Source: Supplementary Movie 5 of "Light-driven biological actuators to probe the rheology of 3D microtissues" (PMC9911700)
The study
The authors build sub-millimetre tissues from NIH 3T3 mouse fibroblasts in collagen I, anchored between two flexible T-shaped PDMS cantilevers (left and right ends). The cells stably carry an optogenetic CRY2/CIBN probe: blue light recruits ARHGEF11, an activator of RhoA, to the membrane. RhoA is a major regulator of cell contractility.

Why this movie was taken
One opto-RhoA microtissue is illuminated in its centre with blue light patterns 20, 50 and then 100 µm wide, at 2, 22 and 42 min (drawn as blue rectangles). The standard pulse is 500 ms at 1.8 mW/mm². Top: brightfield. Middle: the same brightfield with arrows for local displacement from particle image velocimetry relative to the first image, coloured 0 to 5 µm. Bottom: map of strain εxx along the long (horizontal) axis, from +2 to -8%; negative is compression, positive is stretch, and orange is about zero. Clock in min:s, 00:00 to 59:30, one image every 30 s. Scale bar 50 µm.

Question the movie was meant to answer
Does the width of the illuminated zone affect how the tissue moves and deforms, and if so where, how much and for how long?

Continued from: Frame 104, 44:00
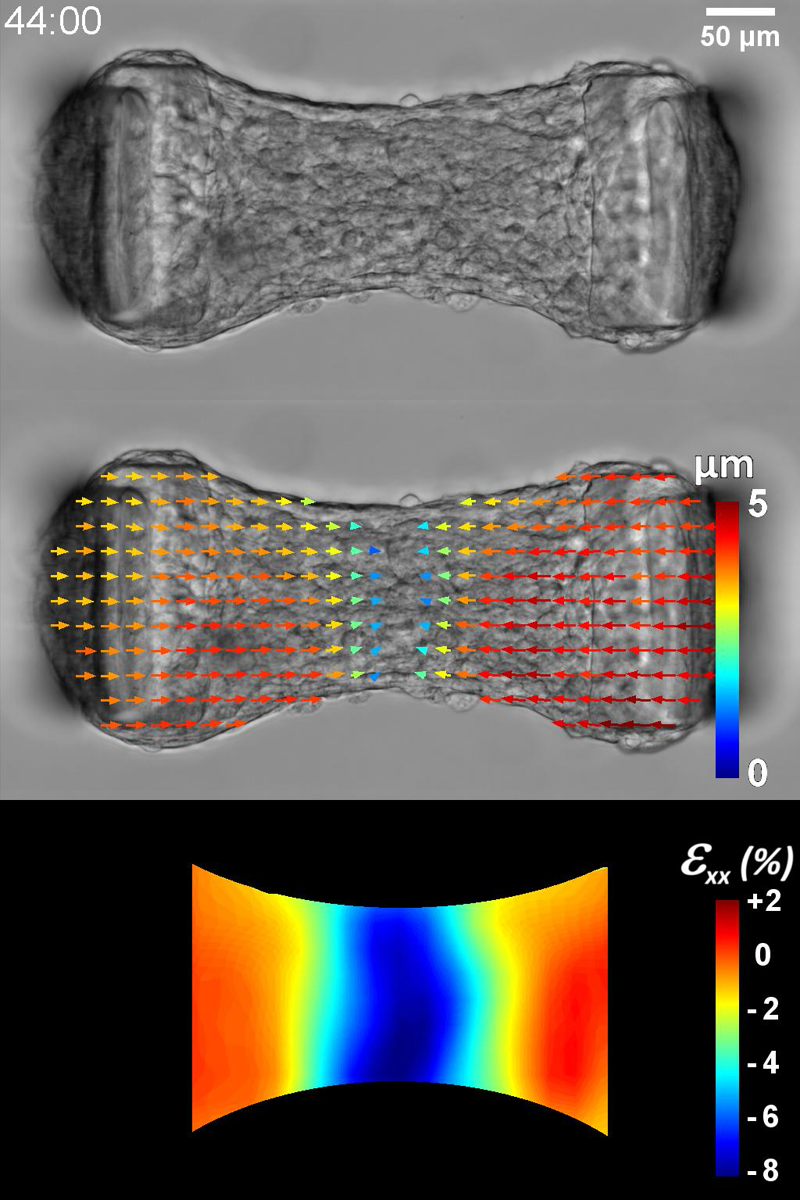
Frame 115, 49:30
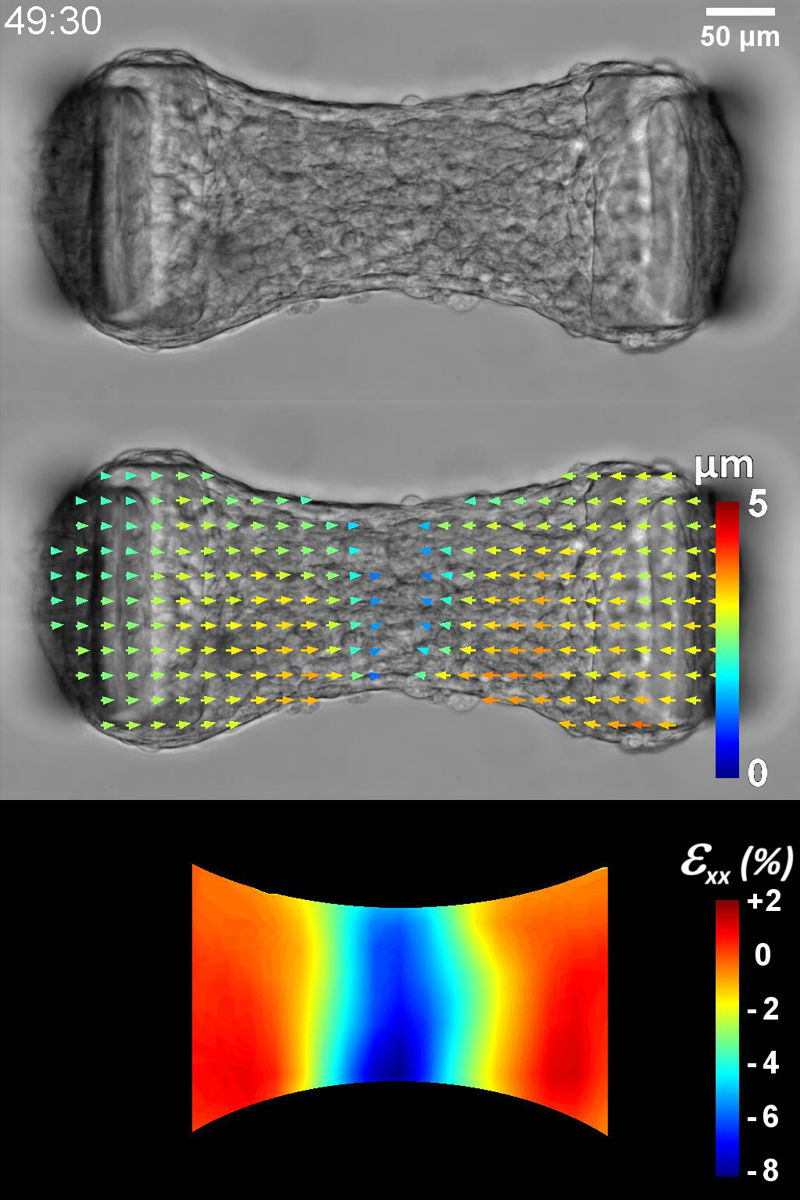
The waist fibroblasts reach peak shortening at about 45:00-46:00, 3-4 min after the 100 µm pulse, then begin to relax. Peak timing resembles that after the narrower pulses, so width seems to change amplitude more than kinetics. Compression reaches the map's 8% limit over a broad central zone, hiding the true maximum. Anchors move in by up to about 4 µm on the left and almost 5 µm on the right.

By 49:30 those displacements have fallen to roughly 2-2.5 and 3 µm, yet central compression remains about 6%, and 7-8% at the lower free edge. The anchors are no more bent than at 42:30, implying similar or lower tension, but both flanks are now stretched by about 1%, and the left flank lengthened further while the anchors were springing back. Purely elastic flanks should shorten as tension falls, so viscoelastic creep fits better, though declining tone in unlit cells could contribute.

The lower edge lags after a second pulse, suggesting a local difference in contractility or relaxation.

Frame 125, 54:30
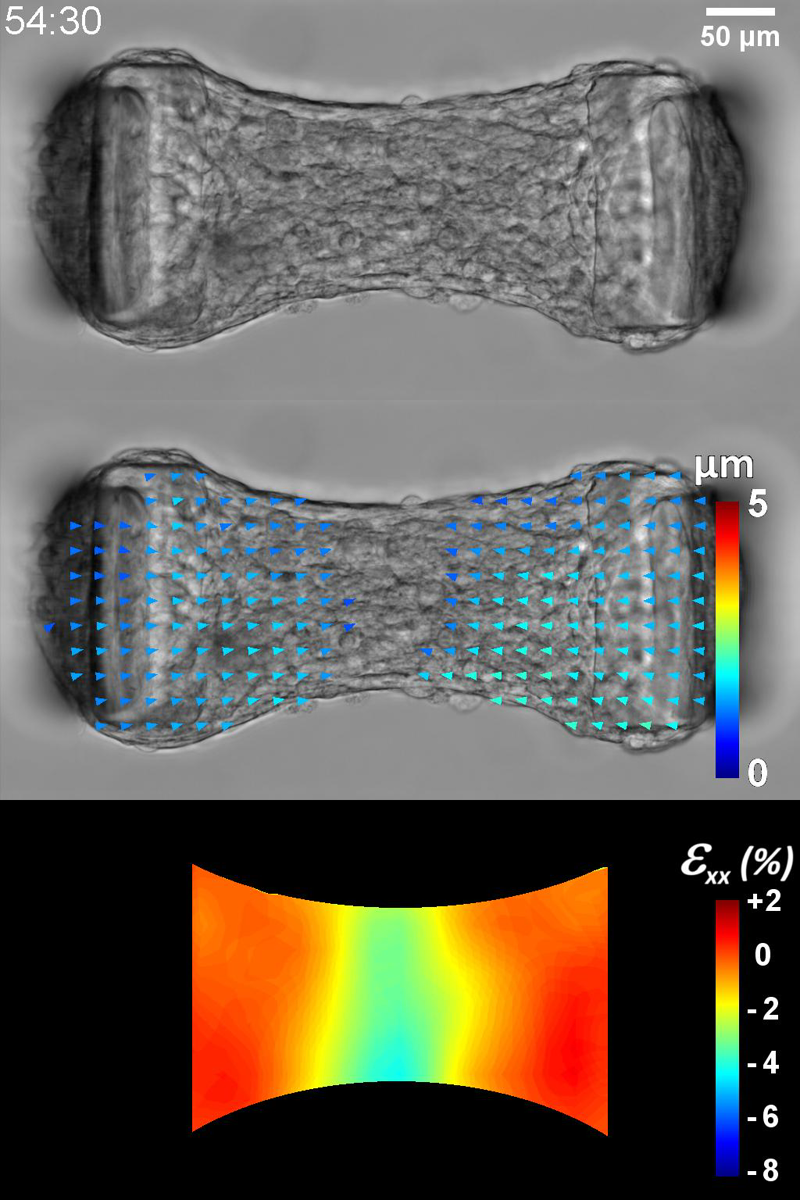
The waist fibroblasts are losing their light-induced contraction, and the bent cantilevers are pulling the tissue back out. Central compression falls from about 6% to just over 3%, and from 7-8% to about 4% at the lower free edge, with the pace slowing after about 53:00. Anchor displacement roughly halves, to a little over 1 µm on the left and 1.5-2 µm on the right. At 12.5 min after the pulse, about 40% or less of peak compression remains, since the peak was clipped at 8%. The narrower pulses left about 40% (20 µm) and 30% (50 µm) at this delay, so decay still seems set by CRY2-RhoA-ROCK-myosin shutdown and tissue viscoelasticity, with no sign that wider light prolongs it.

The lower edge loses compression by about the same fraction as the rest, so my "lag" there is better read as stronger contraction than as slower relaxation.

Stretch nearly disappears from the left flank on average but only partly eases in the right, where it still reaches about 0.9%. The flanks therefore probably combine elastic recoil with slower creep, although differing tone in unlit cells remains possible.

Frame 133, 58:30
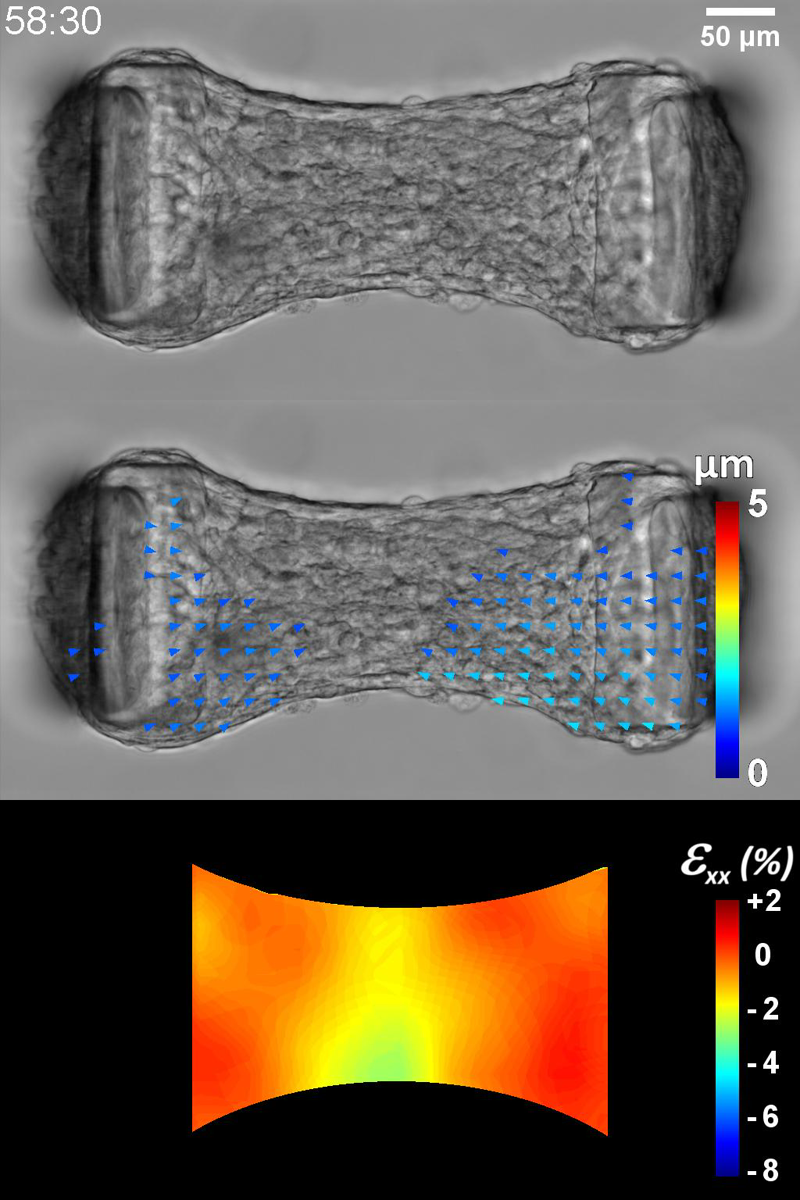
The waist fibroblasts are nearing resting length as light-induced contraction fades and the cantilevers unbend, but recovery is slowing. Compression eases from just over 3% to about 1.5-2% across most of the waist, and from about 4% to about 2.5% at the lower free edge. At 16.5 min after the pulse, a quarter or less of peak compression remains in the upper and middle waist, against about 30% after 20 µm and just under 20% after 50 µm. Width has thus mainly changed how much tissue contracts and how far the anchors move, and has not prolonged the response.

The lower edge now loses proportionally less than the rest, so slower relaxation there, which I discounted at 54:30, is again possible.

The left cantilever head is still about 0.8 µm inward, though mostly below the arrow threshold, while the right stays about 1.2 µm inward, and more low down. Since tension along the band should balance at both ends, this probably reflects differing compliance, rotation or slight drift. Right-flank stretch eases only slightly, to about 0.7% at most, favouring slow rearrangement; recovery remains incomplete.

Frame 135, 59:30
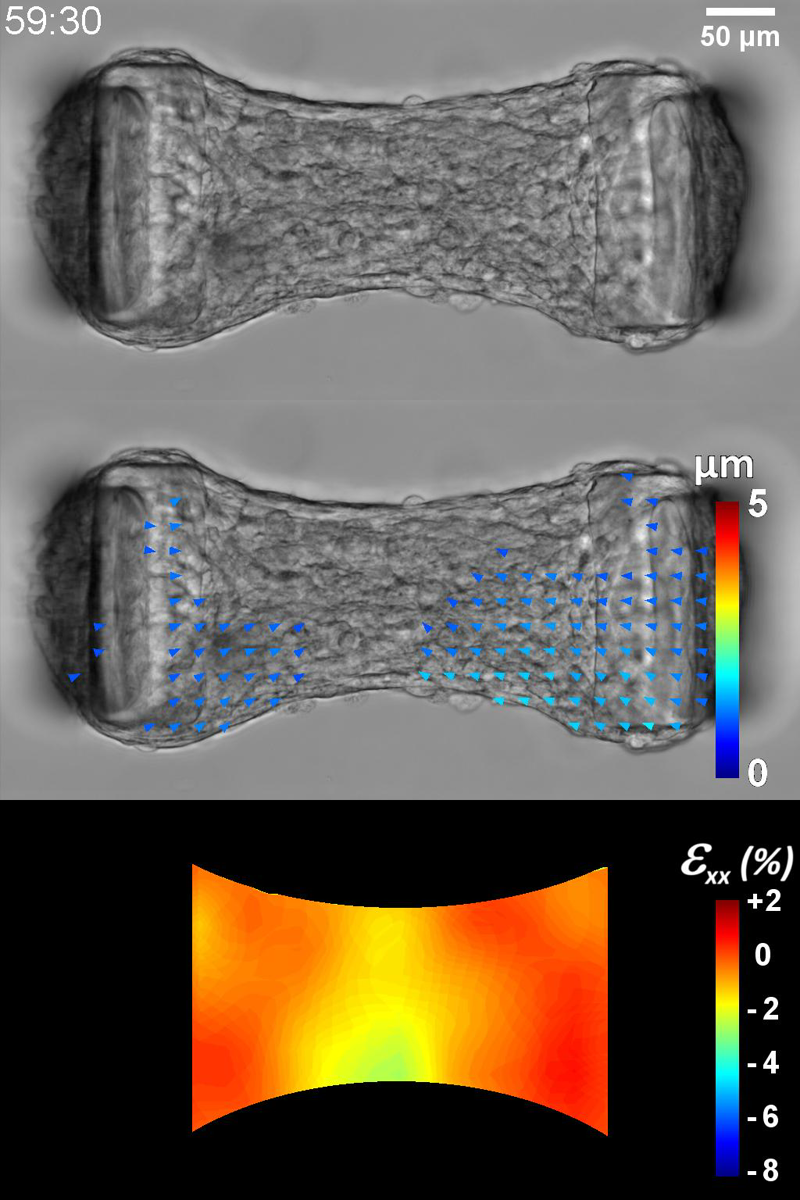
The tissue barely changes in this last minute: 17.5 min after the 100 µm pulse, its waist fibroblasts are in the slow tail of relaxation. Compression is about 1.4-1.6% across the upper and middle waist and about 2.5% at the lower free edge, while right-flank stretch persists. Lingering myosin tone or slow viscous return of cytoskeleton and collagen could each hold this residue, so lasting remodelling cannot be told from unfinished recovery.

Both cantilevers are still bent inward, about 0.75 µm on the left and 1.2 µm on the right. Arrows near the left anchor vanish and return within a minute, but this reflects shifts of only about 0.1 µm across the display threshold, with the opposite sign on the right. Such a small shift of the whole field cannot account for the left-right difference, so unequal compliance or rotation of the cantilevers remains more likely.

Across the three pulses, wider light pulled the anchors further, almost in proportion to the added width: their combined approach peaked at 3.8, 5.4 and 8.2 µm. From 50 to 100 µm this came mainly with a broader compressed zone; from 20 to 50 µm peak compression rose as well. Timing of contraction was similar, and wider light did not prolong recovery.

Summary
NIH 3T3 fibroblasts and collagen form one tensed band whose actomyosin pull is nearly balanced by two bent cantilevers; before each pulse the anchors creep together by only 0.3-0.65 µm in 2 min. Each pulse should recruit ARHGEF11 to the membrane, activating RhoA, ROCK and myosin II, although only the mechanics are visible here. Within 30 s of each pulse (02:30, 22:30, 42:30), the lit waist shortens and draws both anchors inward, while unlit flanks transmit the pull with little strain. Shortening outlasts the 500 ms light, peaking around 05:30-06:30, 25:30 and 45:00-46:00. The tissue then relaxes more slowly, probably as signalling shuts down and the cantilevers and matrix pull it back, while the flanks become weakly stretched. About 17.5 min after each pulse, roughly 15-30% of peak compression remains, and the anchors are still 1.6-1.9 µm closer together (19:30, 39:30, 59:30). At 20:00 and 40:00 the recording breaks: the anchors jump apart and measurements are re-zeroed. Contraction stays centred on the waist, with no wave spreading through unlit cells.

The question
Yes: width mainly changes how much tissue contracts and how far it moves. For 20, 50 and 100 µm, peak flank displacement was about 2, 3 and 4-5 µm, and the anchors' combined approach 3.8, 5.4 and 8.2 µm, about 0.05 µm more per added µm of light. Peak central compression rose from about 6% to 7-8% to at least 8%, where the map clips. The compressed zone also broadened, at 30 s from about 80 to 90 to 125 µm at half depth, so the 20 µm zone is blurred well beyond its light by coupling, scatter or tracking. Peak time, about 3-4.5 min, was similar, and wider light did not prolong recovery. The movie shows where and the ranking clearly, but answers only partly overall: one tissue was tested in one increasing order, from a different resting length each time, and width also changes the total light delivered.

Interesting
The tissue re-lengthens unseen at both breaks, and past its starting length: the anchors are about 1.9 µm further apart at 20:00 and almost 4 µm at 40:00 than at 00:00. The outward movement is clear; pauses between recordings and falling resting tension are the likeliest reading, with refocusing a smaller contributor. Uninterrupted recording with an unlit control would test it.

Flank stretch peaks 2-4 min after the waist is shortest and fades late, chiefly on the right (31:00, 54:30), suggesting viscoelastic creep of unlit tissue. The same delay is reported for another tissue of this study, lit on one half. Confidence is moderate, since changing tone in unlit cells could contribute. Cantilever force during longer recovery, with and without myosin inhibition, would help.

Compression stays deepest at the lower free edge after the two wider pulses (31:00, 59:30); the cause is uncertain, and lighting each edge separately while imaging actin and phospho-myosin would test it. Edge cells also change: one rounds up and swings away from the lower edge between about 05:00 and 15:30, and further rounded profiles appear at the breaks. They could be dividing, detaching or dying cells, or partly a focus change; 3D imaging with nuclear and death markers would distinguish these.

